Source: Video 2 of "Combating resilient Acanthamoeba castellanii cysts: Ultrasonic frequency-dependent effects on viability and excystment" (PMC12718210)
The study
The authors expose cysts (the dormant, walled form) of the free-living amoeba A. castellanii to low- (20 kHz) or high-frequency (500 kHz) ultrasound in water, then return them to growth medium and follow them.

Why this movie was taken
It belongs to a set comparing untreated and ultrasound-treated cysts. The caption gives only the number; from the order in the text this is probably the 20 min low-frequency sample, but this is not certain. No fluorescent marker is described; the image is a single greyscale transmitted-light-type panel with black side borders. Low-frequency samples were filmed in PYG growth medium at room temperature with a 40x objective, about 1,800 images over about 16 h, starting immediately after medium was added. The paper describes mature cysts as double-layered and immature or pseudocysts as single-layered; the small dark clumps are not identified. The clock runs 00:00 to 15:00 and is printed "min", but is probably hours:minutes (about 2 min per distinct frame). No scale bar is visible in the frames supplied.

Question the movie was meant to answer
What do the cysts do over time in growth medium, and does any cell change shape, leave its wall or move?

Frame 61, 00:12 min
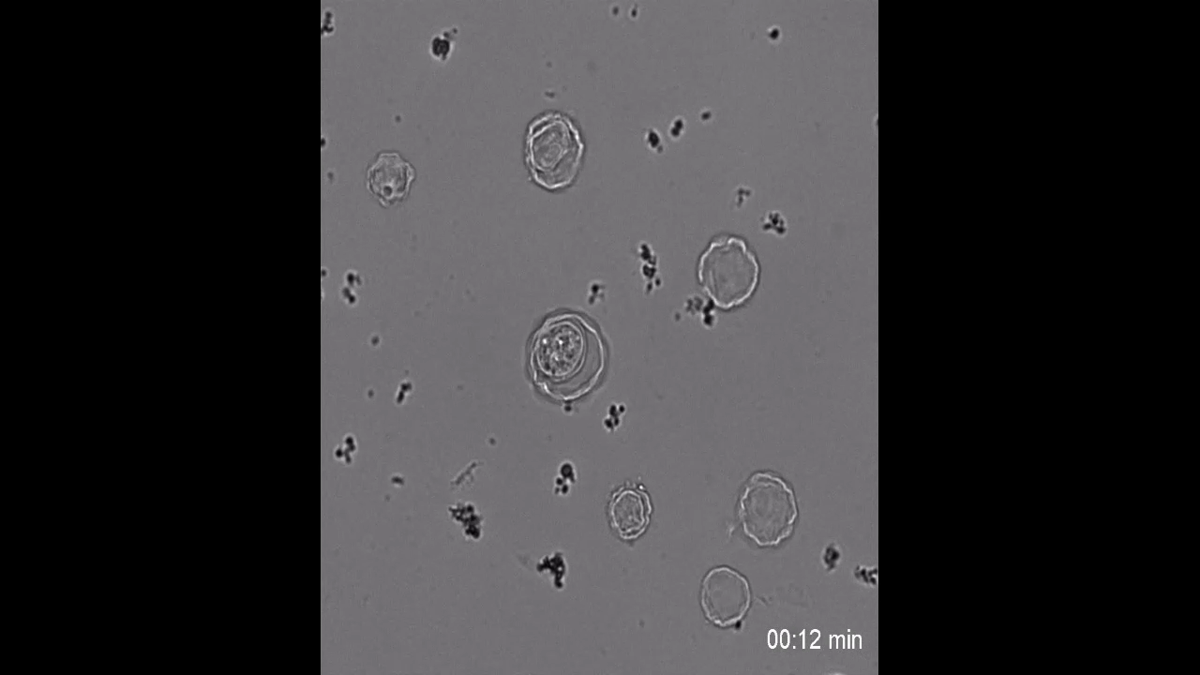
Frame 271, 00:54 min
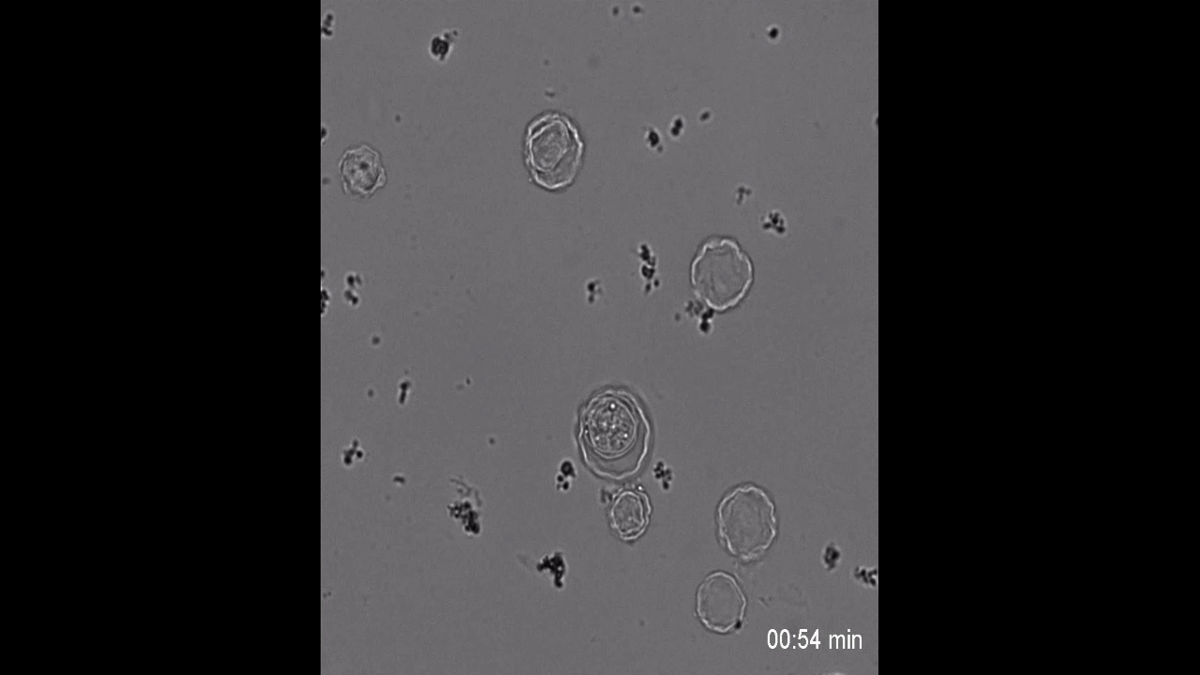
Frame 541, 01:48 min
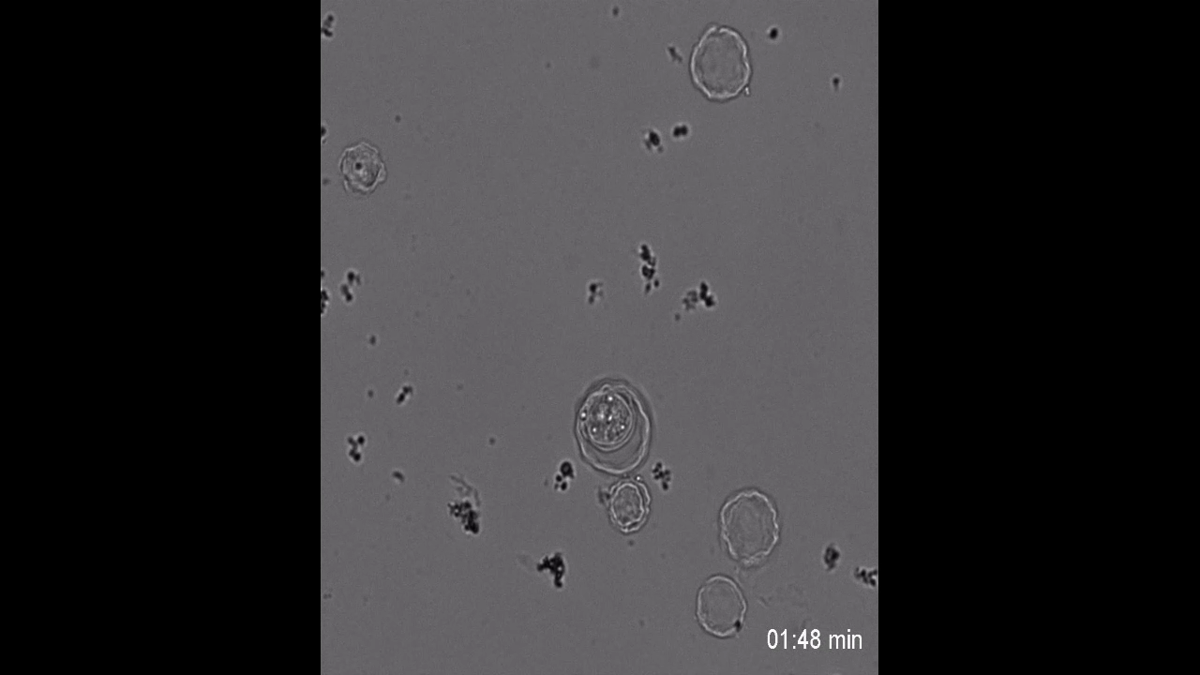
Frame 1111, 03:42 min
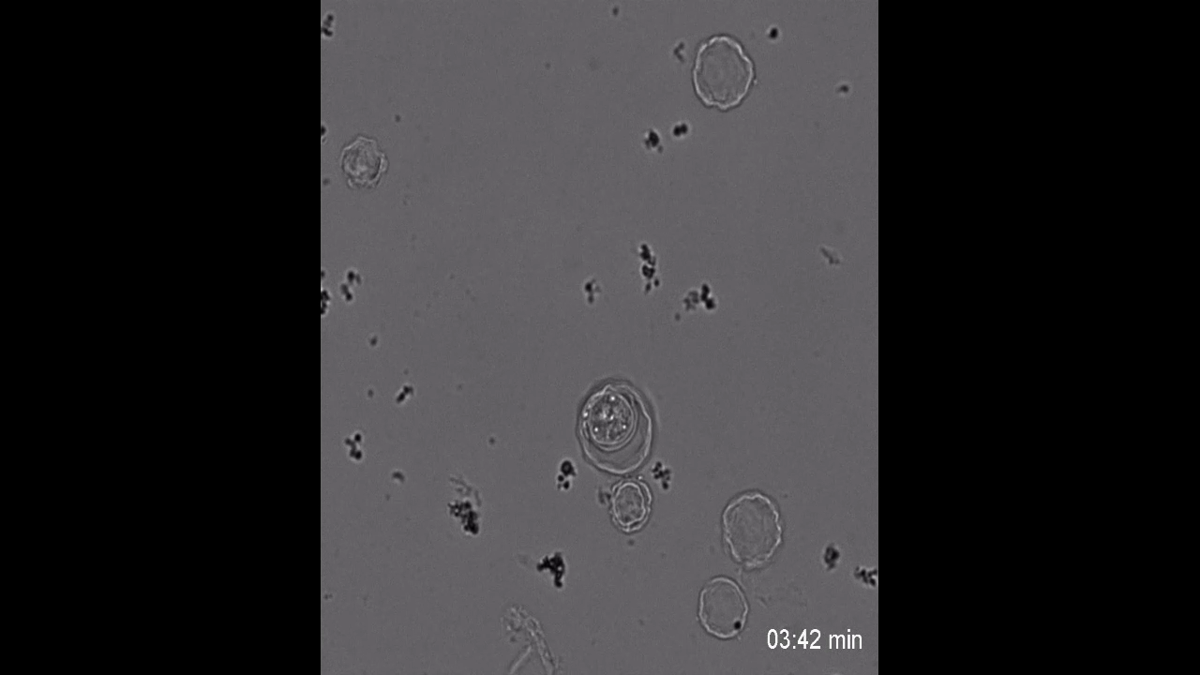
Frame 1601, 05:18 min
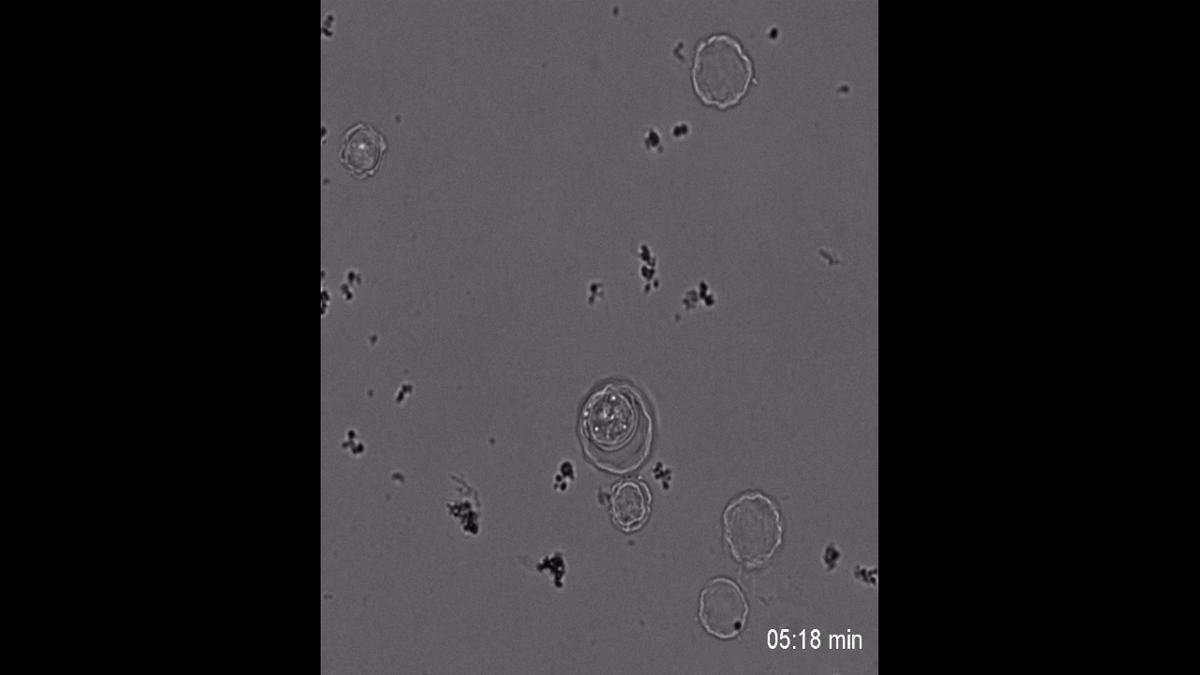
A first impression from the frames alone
A walled, unhatched cell appears to run a contractile vacuole for about fifteen clock hours. A round dark spot repeatedly appears, changes size, sometimes shows as two touching spots, and vanishes behind a nearly fixed wall. The granules of the large cyst stay sharp and still in the same images. Contractile vacuoles do this in living amoebae, so this cell is probably alive and expelling water without opening its wall. Whether it is waking, stalled after waking, or never fully dormant is open. If the sample was treated with ultrasound, which is uncertain, it would be a survivor that an excystation count would score as inactive.

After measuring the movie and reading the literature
Walled amoeba shows bubble-like pulsing in bouts
In one small walled amoeba that did not hatch during about 15 hours of filming, a dark bubble-like spot repeatedly appears, changes size and vanishes in on-and-off bouts, most likely its water pump, which suggests, but does not prove, that the cell is alive.

What is missing comes first. Nobody tested osmolarity, viability, depth or later hatching of this cell, and I could not follow a contractile vacuole in a trophozoite under the same optics. Pump and life are therefore inferences.

What is seen is firm. A small angular cyst at the left edge contains a round dark spot that appears, changes size, sometimes looks double, vanishes and returns while the wall hardly changes. Its image-to-image variation is 11.1 units, against 1.2 and 1.4 in the two other intact cysts measured, 0.8 and 2.1 in empty shells and 0.9 in a clump. That is 1 of 3 intact cells.

The first reader was right about the spot, not about its continuity. It is found in 60 to 85% of images in four stretches but in 0 of 43 and 0 of 13 images in two gaps (limits set after viewing). A pause in pumping is one reading; a vacuole out of its focal plane is another.

The amoeba's water pump, the contractile vacuole, explains this best, at about 75%. Within bouts, spot strength in one image does not positively predict the next, while position is kept in three of four bouts. A pump faster than the roughly three-minute sampling would look so. Three measurements go against a tidy story. In mmc5 successive images are correlated (+0.46). One growth run lasts six images, slow for a fast pump. The slow level of the spot correlates moderately with wall and clump sharpness (-0.31, 0.39), although image-to-image changes do not follow the wall (-0.13). A body of constant size moving through focus remains the main rival.

The behaviour repeats in one of four other movies. Among close-cropped cells, mmc5 has one clear and one weak case of four, mmc3 none of four, mmc1 none of four; most of these are by eye. The clear mmc5 cell varies by 11.8 against 1.9 in a static neighbour. mmc4 was not examined cell by cell. Treatments are matched to videos only by text order, so no ultrasound effect can be claimed.

The paper's text and Figs 1 and 2 count and display intact, rounded or emerged cells and never mention a vacuole. A cell scored as unhatched may thus be active; but the authors report immature cysts, so it may never have been dormant.

Pulsing inside a cyst wall is known: in Colpoda it precedes hatching and lasts about 30 minutes. Left as possibly new are the amoeba, the hours, the bouts and the lack of hatching. Ten searches at most were possible and older excystment work was not reachable, so I score it a new case of a known kind.

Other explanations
1. A body of constant size moving through focus: about 13%. For: bright spots in quiet phases (peaks 60.5 and 72.8 against 37-48 in active ones) could be contrast inversion; slow correlation with wall and clump sharpness. Against: spot changes do not follow wall sharpness (r = -0.13), two-lobed forms, area changes; median bright response differs little between phases (29.5-35.3 against 30.2-32.2). A single plane cannot exclude it.
2. Digestive vacuoles or an ingested particle moving in a live cell: about 10%. For: the interior stirs. Against: mostly one round spot that vanishes and returns nearby.
3. Drift, compression, repeated frames, illumination: about 1%. Against: simultaneous controls vary 5-20 times less; duplicates removed.
4. Brownian motion in a dead shell: about 1%. Against: two shells lack it.
Cell state is a separate question: awakened but unhatched, slowly hatching, or immature/pseudocyst. The last is serious, since the preparation contained such cells.

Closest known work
Nearest, opened: PMC4070682 (Colpoda). Same: contractile vacuole pulsing inside the cyst as first sign of excystment. Differs: ciliate; begins from ~30 min, lasts ~30 min, then an excystment vacuole and hatching. Left as possibly new: an Acanthamoeba cell doing it for hours, in bouts, without hatching in view.
PMC13731103 (Vorticella, passages): contractile vacuole formation starts release from the cyst; ciliate.
PMC11945136 (Acanthamoeba review, passages): vacuoles in trophozoites; no pumping cyst in passages returned.
PMC10100661 (passages): contractile vacuoles by phase contrast in trophozoites and infected Acanthamoeba, not cysts.
PMC9511172, PMC12502773 (keyword passages): no pulsating vacuole in passages returned.
From memory, not found: Mattar and Byers 1971 on Acanthamoeba excystment may already describe vacuole activity before emergence; untested.

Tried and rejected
Continuous activity for 15 h: rejected (0 of 43 and 0 of 13 images in two gaps). Shared refocusing as the main cause: not supported by image-to-image changes (r = -0.13), though slow levels correlate (-0.31, 0.39). Pump period: not measurable. Trophozoites as contrast standard: failed, vacuoles could not be followed. The mmc5 fraction of images below threshold (67%) is not used, since static dark granules also cross that threshold (the static neighbour scores 100%). Two scripts ran out of memory; the last stopped before one mmc3 and all mmc1 cells.

